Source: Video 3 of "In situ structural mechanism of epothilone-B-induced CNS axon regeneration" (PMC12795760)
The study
The authors grow explants of thalamus from embryonic day 15.5 mouse brains, cut the outgrowing axons with a fine glass needle (axotomy) at least 250 µm from the explant centre, and study how the injured axons respond with or without epothilone B (EpoB), a microtubule-stabilizing drug, using light and cryo-electron microscopy.

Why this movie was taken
It is a dose test of EpoB on cut axons. Seven panels, each a different field, are labelled by dose: top row 0.1, 1 and 10 nM; middle row 100 nM, 1 µM and 5 µM; bottom 10 µM. There is no untreated panel. The images are greyscale with no fluorescent marker; the paper used differential interference contrast for similar films, but does not name the method for this one. The red dotted lines mark the cut sites (the 10 µM panel has two). The printed clock runs from 0 to 40 min; the frame interval is not stated. Scale bar 10 µm.

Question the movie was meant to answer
What does each cut axon do relative to its cut site over time, and does this differ between EpoB doses?

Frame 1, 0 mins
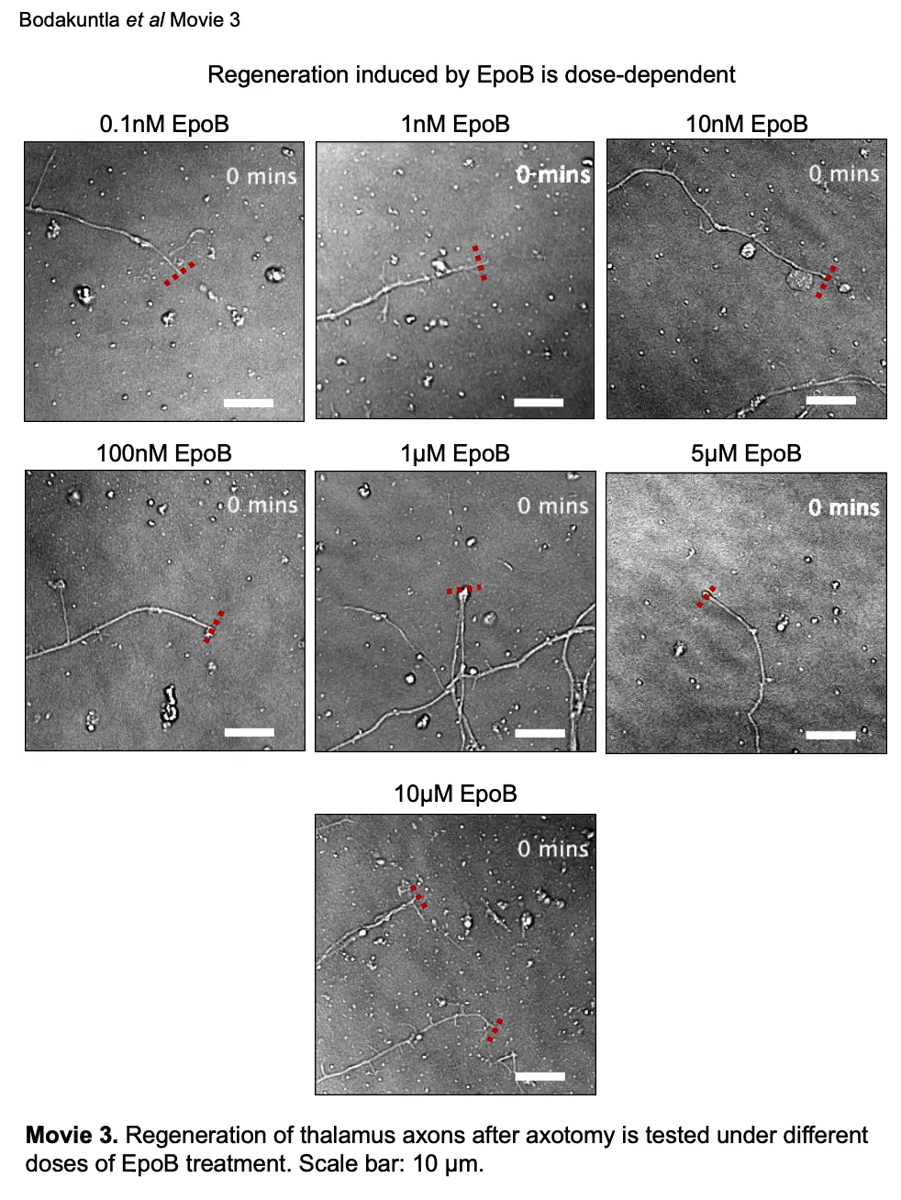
These are axons of embryonic mouse thalamic neurons, each a membrane tube supplied by a cell body in an explant outside the field. Parallel microtubules fill the shaft, bearing load and serving as tracks for motors that carry membrane and proteins outward. In a growing axon, they feed a growth cone, where actin drives protrusion and advancing microtubules consolidate it. From other work, cutting lets in calcium, which activates proteases such as calpain and also drives resealing of the cut membrane [PMC8706492]; the stump must then either retract or rebuild a tip. EpoB binds β-tubulin and stabilizes the lattice, so the doses test how much stabilization supports regrowth, and whether too much freezes the dynamics that steering and extension need.

At time zero, the axons have just lost their distal parts: each remaining shaft ends within about 2 µm of its cut line, and none has a spread growth cone there. Two stumps are already swollen. The 1 µM axon ends in a bulb, and the 0.1 nM axon carries an elongated swelling about 8 µm behind its cut, with a thinner stretch beyond it. Either may be membrane and organelles piling up where transport is interrupted, or may predate the cut. Granular material beyond the 0.1 nM cut may be remains of the severed segment, and the rounded body lying about 4 µm beyond the 10 nM cut is separate from that axon. Uncut neighbours crossing the 1 µM field carry a few short side filaments. With one or two axons per dose and no untreated panel, each stump's cut line is its own reference.

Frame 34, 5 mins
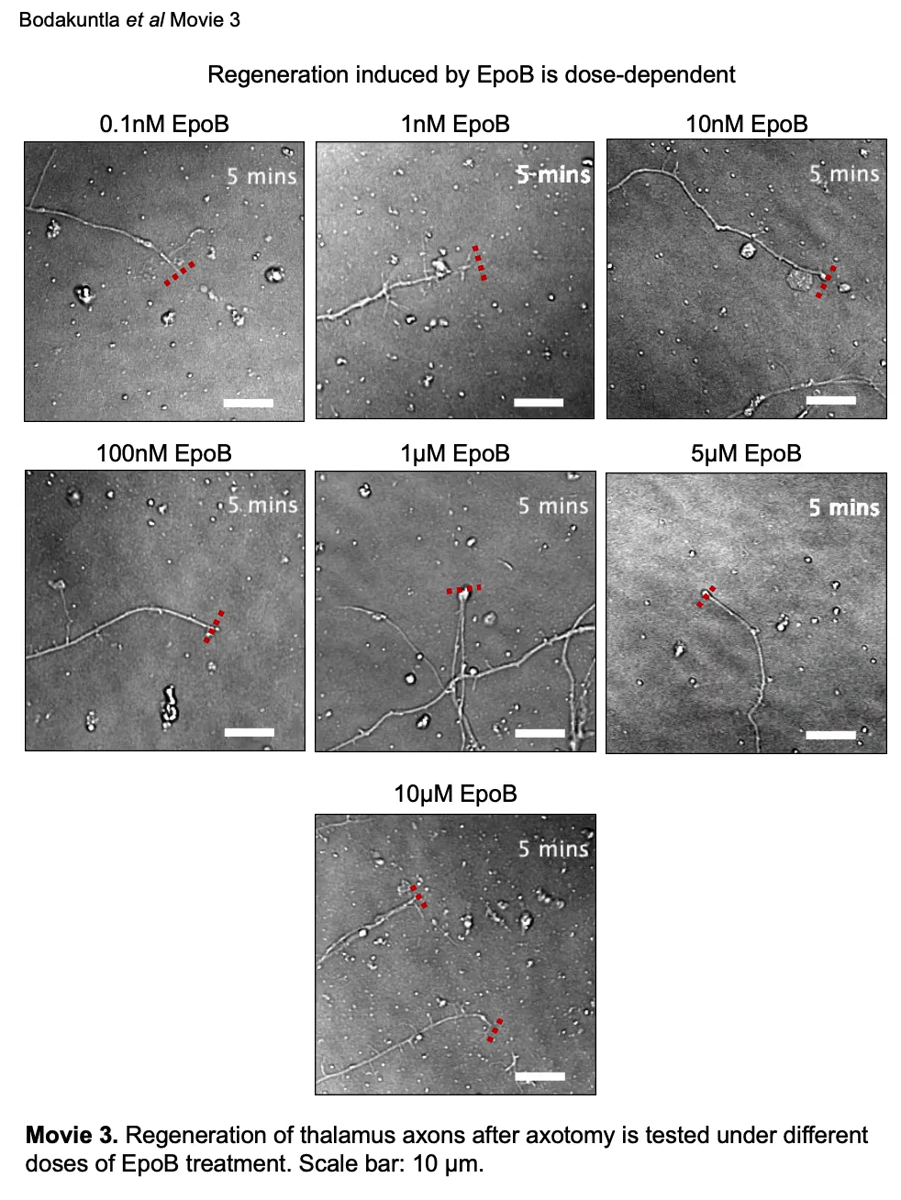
Five minutes after the cut, most stumps are holding their length, so the wounds have probably resealed enough to stop a rapid collapse, but none has rebuilt a growth cone. The clearest change is at 1 nM, where the end has drawn back from about 2 µm past its cut to about 2 µm short of it and sends out short side processes, while a small fan of filaments opens some 20 µm back along the shaft. The distal membrane probably withdrew as its thin end lost support, yet actin protrusion is already under way behind it.

At 100 nM the stump now pokes about a micrometre past its line. That could be the first actin-driven protrusion, but it is too small to call regrowth. At 0.1 nM a dense, rod-like segment stands out in the thin stretch between the swelling and the cut, perhaps an organelle or a clump of cargo. The 1 µM stump keeps its swelling without advancing, and the side filaments on its uncut neighbours were already there at the start, so they are no sign of new protrusion. The 0.1 nM, 10 nM, 5 µM and 10 µM ends have barely moved, so no dose trend can be read yet.

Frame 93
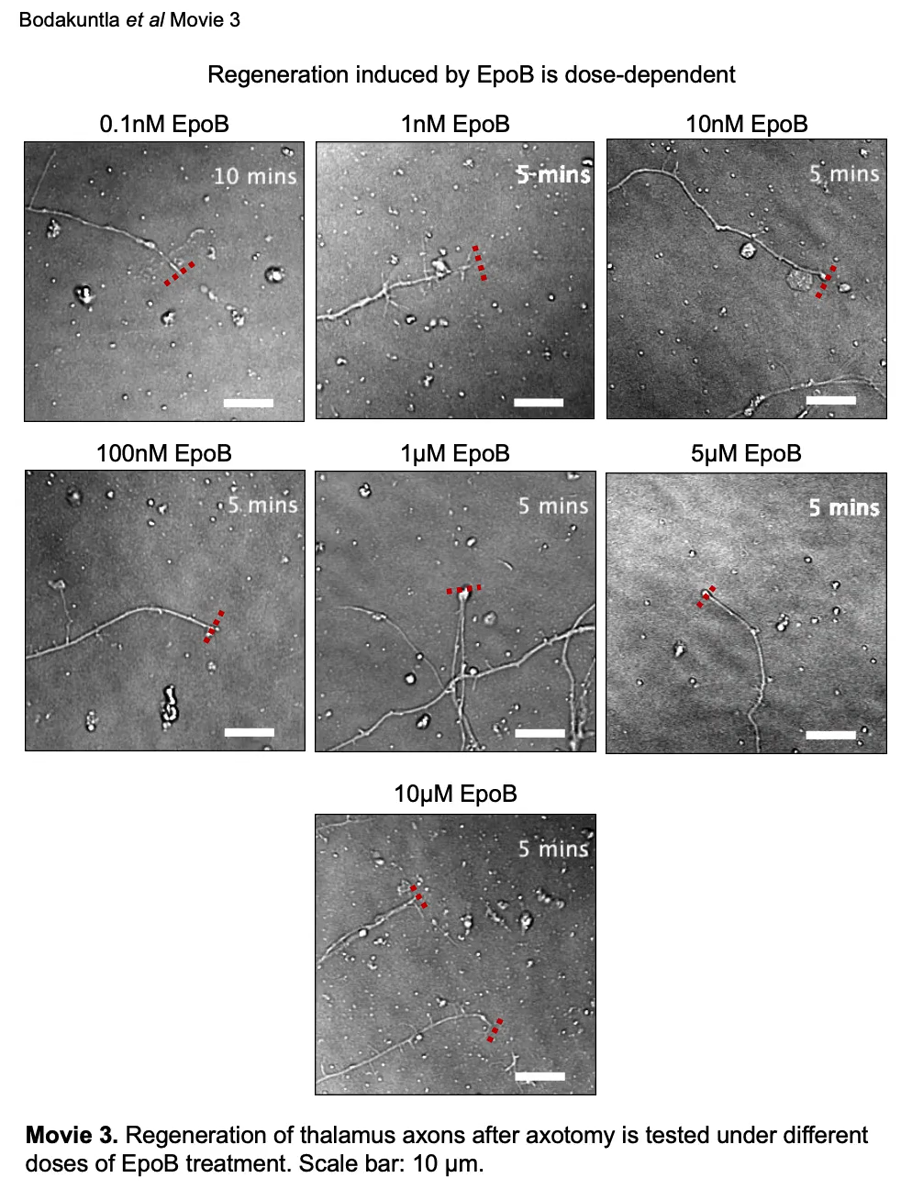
At 0.1 nM, the only dose for which the clock has moved on, the cut axon holds its end at the cut line at 10 minutes, but material inside it is moving. The dense segment that lay midway along the thin distal stretch now lies next to the wound, about 2-3 µm farther out, if it is the same one. Cargo can therefore probably still travel the last few micrometres, perhaps on surviving microtubules or by cytoplasmic flow, and then stop at the sealed end without being built into a new tip.

The swelling about 8 µm behind the cut has been there from the start and has hardly shifted, so it marks a lasting bulge rather than new beading. The shaft stays continuous, so the remaining cytoskeleton and its attachment to the substrate are probably holding its length against tension. The fine curved process beside the stump persists without becoming a new leading tip, and the granular remains beyond the cut stay separate. Without an untreated axon, this stall cannot be blamed on too little EpoB. The other six doses still show 5 minutes, so their unchanged stumps add no new evidence.

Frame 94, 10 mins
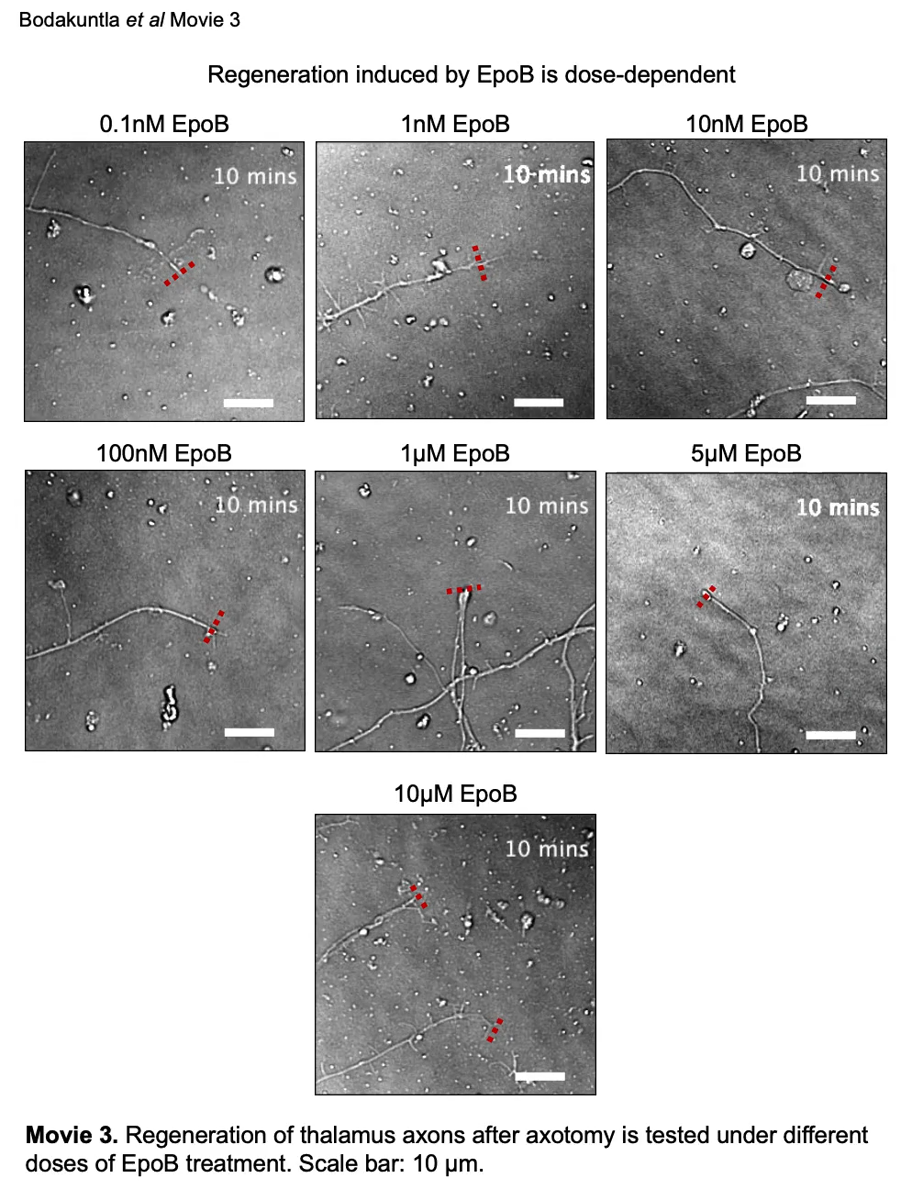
The low-dose stumps are starting to protrude. At 1 nM the end has gone from about 2 µm short of its cut to a fine tip about 5 µm past it, more than a micrometre per minute. Many short side filaments line its shaft, and a tuft of spiky processes sits some 35 µm back, at the edge of the field; these are probably actin-based. Its withdrawal at 5 minutes was therefore a brief, reversible setback rather than lasting degeneration.

At 10 nM the axon has crossed its cut for the first time: its shaft now reaches about 3 µm beyond the line, toward the rounded body that has lain there since the start, and a fine side process about 4 µm long rises just behind the wound. At 100 nM a very thin tip reaches about 3 µm past the line, with a second filament beside it. The 1 µM bulb has narrowed without advancing, perhaps because piled-up membrane has been redistributed. One 10 µM axon has stretched a thin side branch from just behind its wound to a fragment beyond the cut, so protrusion is not abolished there, although its main end stays put. The 0.1 nM and 5 µM ends remain nearly still. This hints at better recovery at low doses, but with one or two axons each it is only a hint.

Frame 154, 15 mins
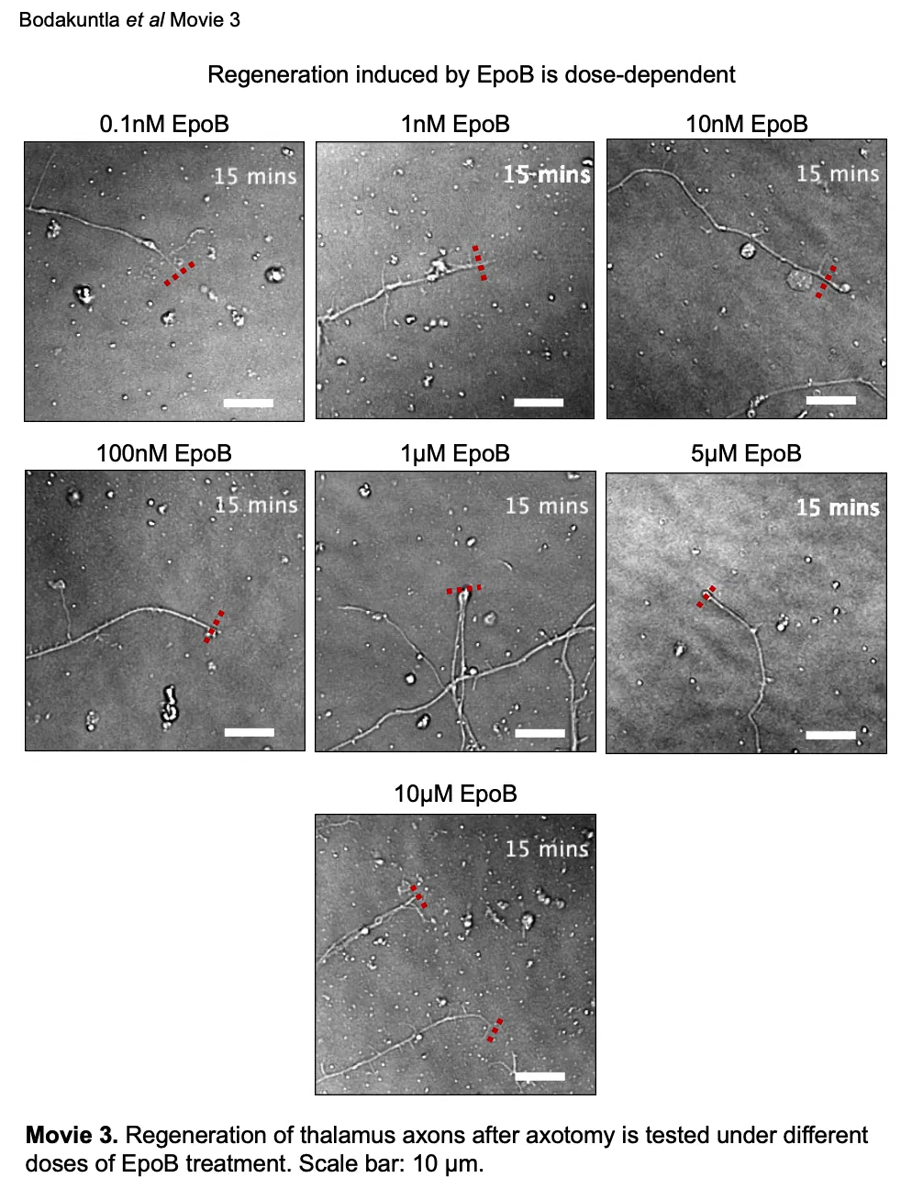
The cut axons are probing unevenly: thin protrusions are turning over at 1 and 100 nM, while the 10 nM axon keeps what it has gained. At 1 nM the tip has shortened from about 5 to 3-4 µm past the cut and most short side filaments are gone, apart from a pair of longer ones about 20 µm back. Such quick turnover suits actin filopodia, which withdraw unless adhesion or invading microtubules stabilize them, though neither can be seen here. Farther back, about 35 µm from the wound at the edge of the field, a thick, splayed process has left the shaft, so the strongest protrusion is far behind the cut.

At 10 nM the shaft reaches about 4 µm past its line and abuts the rounded body beyond it, the steadiest advance so far. The 100 nM protrusion has shrunk to about 2 µm. At 0.1 nM the dense segment next to the wound has gone and the stretch beyond the swelling has thinned to a strand, while the swelling itself stays in place and looks fuller. Its contents may be draining back from the end, which would fit early loss of microtubules there.

The 1 µM, 5 µM and 10 µM ends hold their lengths, so early extension remains confined to the lower doses.

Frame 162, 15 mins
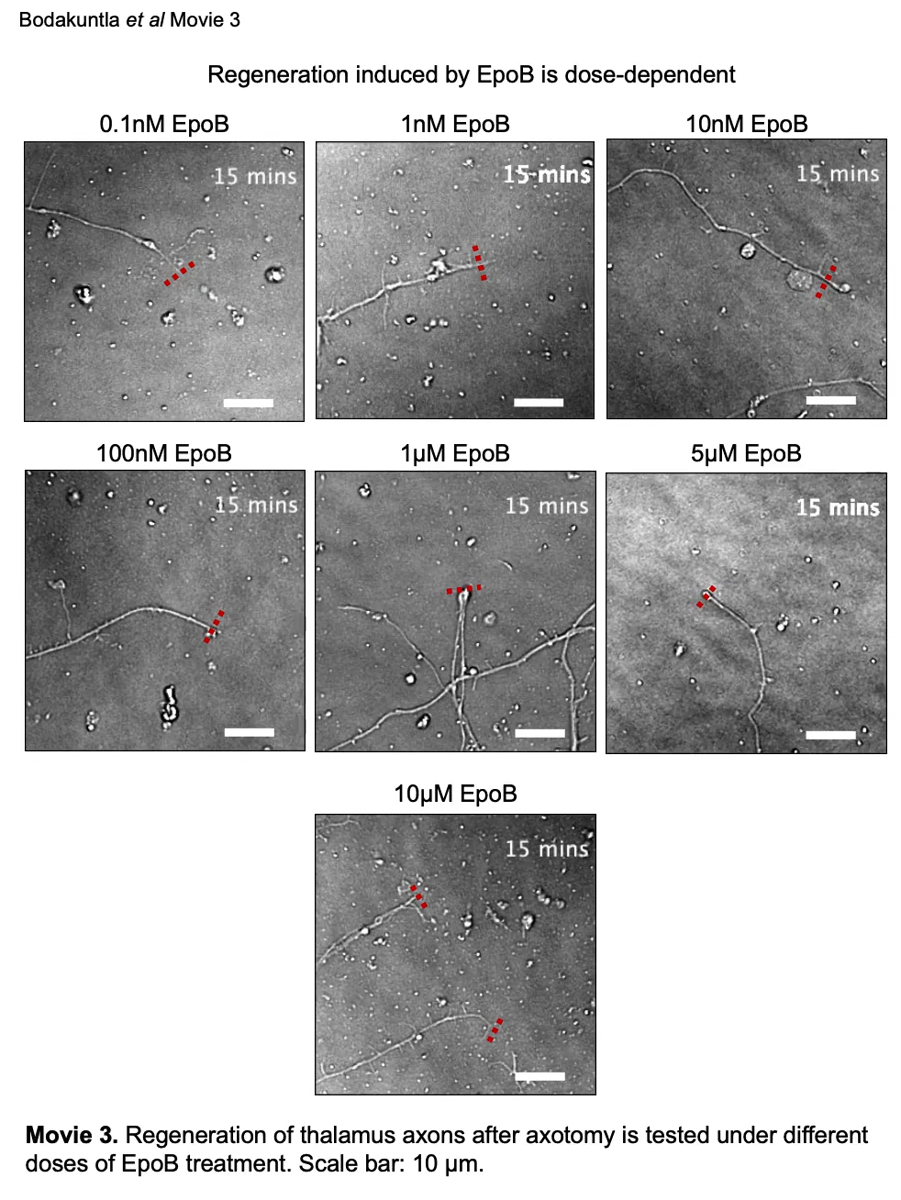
The cut axons show no new behaviour here: every panel still reads 15 minutes and all the stumps are unchanged. This is the same time point held on screen, so it does not show that the axons have stalled for longer, and it says nothing about whether the thick 1 nM side process or the 0.1 nM strand lasts.

The held view does help to separate axon from surroundings at 10 nM. The rounded body at the end of that axon is not a swollen tip: it lay in the same place, free of the axon, at time zero, and the shaft has grown about 4 µm past the cut to meet it. The axon is therefore more likely extending than swelling at a stalled end. The body could serve as a point of attachment or as an obstacle; only growth past it would tell. One axon cannot establish a dose effect.

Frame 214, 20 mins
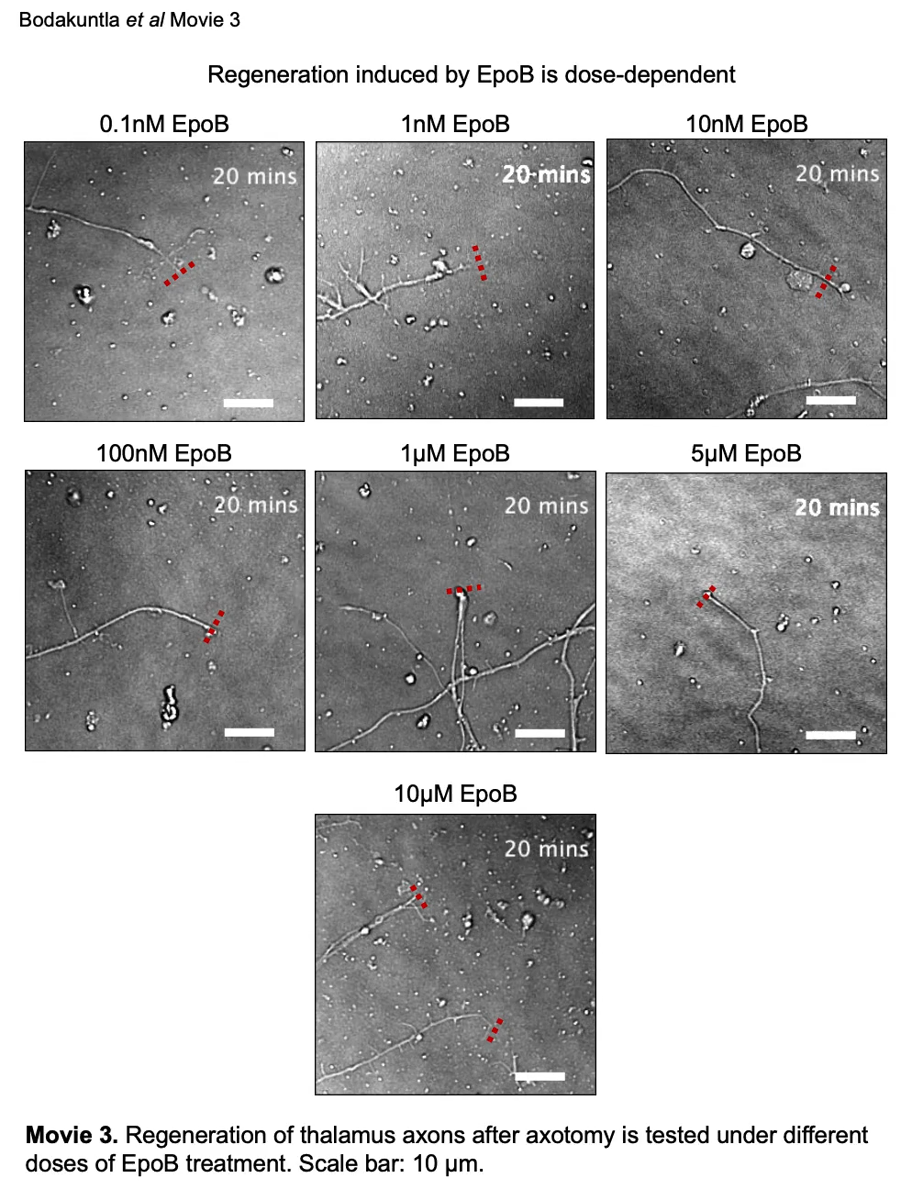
At 1 nM protrusion is now strongest along the shaft, while the cut end itself has withdrawn. Two flared, branched structures, with processes up to nearly 10 µm long, stand about 24 and 30 µm behind the cut, and the tip has gone from 3-4 µm past the line to about 2 µm short of it. Five minutes ago the nearest such structure was about 35 µm back, so if it is the same one it has moved toward the wound at about 2 µm per minute. In cultured hippocampal neurites, growth-cone-like actin waves travel outward at 2-3 µm per minute, and the tip draws back as they approach [PMC5741660]. That match makes a wave a good candidate here; collateral sprouts, or the growth cone of a second axon following this shaft, could look the same.

At 10 nM the axon has bent around the rounded body and continues beyond it as a faint tip, about 5-6 µm past the cut, so its advance goes on. The 1 µM bulb has rounded up at its line, as a stalled end might. The 0.1 nM swelling and its thin strand persist, the 100 nM tip has shrunk to about a micrometre past its line, and the 5 µM and 10 µM ends hold their positions.

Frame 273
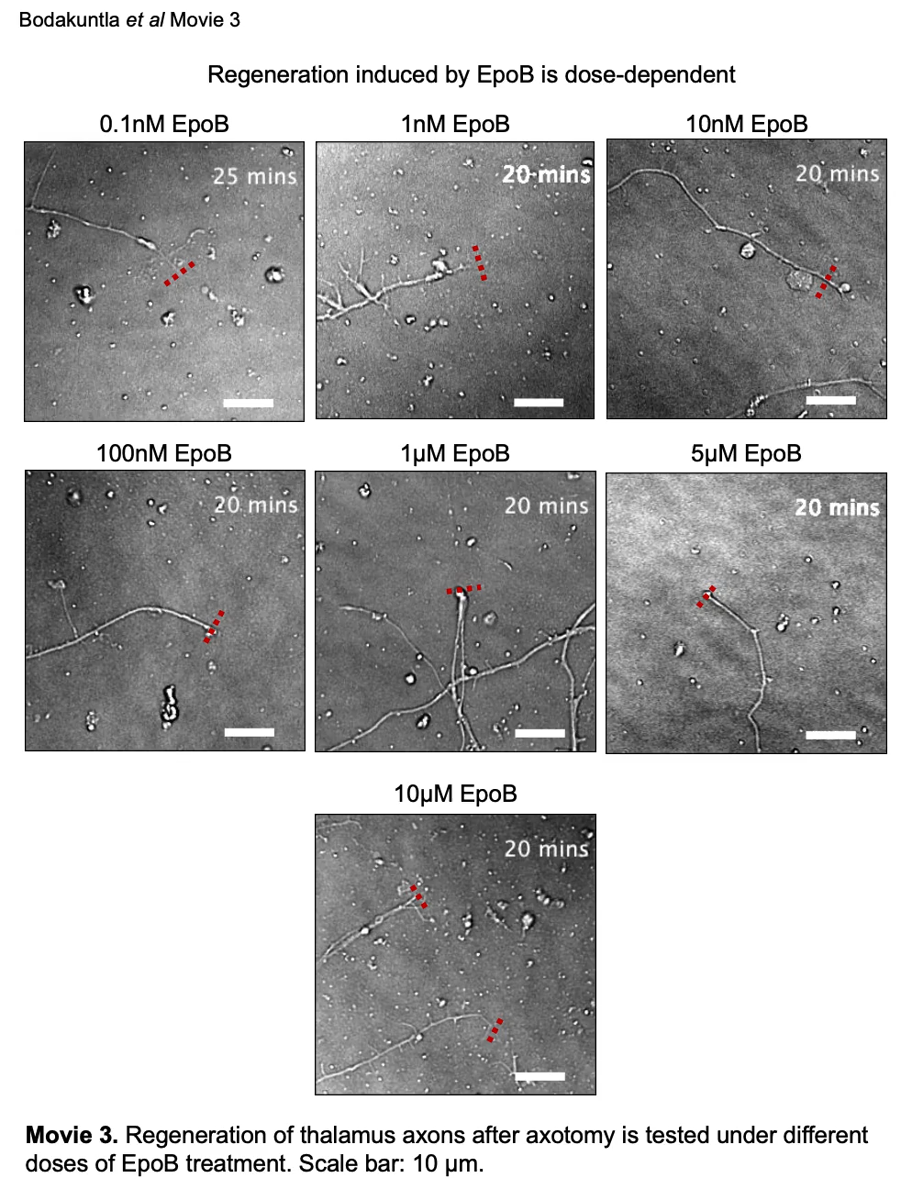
At 0.1 nM, the only dose whose clock has advanced, the thin distal stretch of the injured axon is emptying while the rest holds. The strand between the swelling and the cut has grown fainter, most of all close to the swelling, but can still be followed to near the line. The swelling has become longer and denser, and its front edge is 7-8 µm behind the cut, where it has been since the start. The shaft as a whole is therefore not being pulled back.

Microtubules may have been lost from that end, letting cargo pile up where the tracks stop while a strand of membrane stays stuck to the substrate. A retraction bulb could form this way, although here the bulge was present from the first view and has filled rather than appeared. The end at 1 nM has already withdrawn and recovered once, so this need not be permanent. The other six doses still show 20 minutes and add nothing new, including whether the 1 nM branches last.

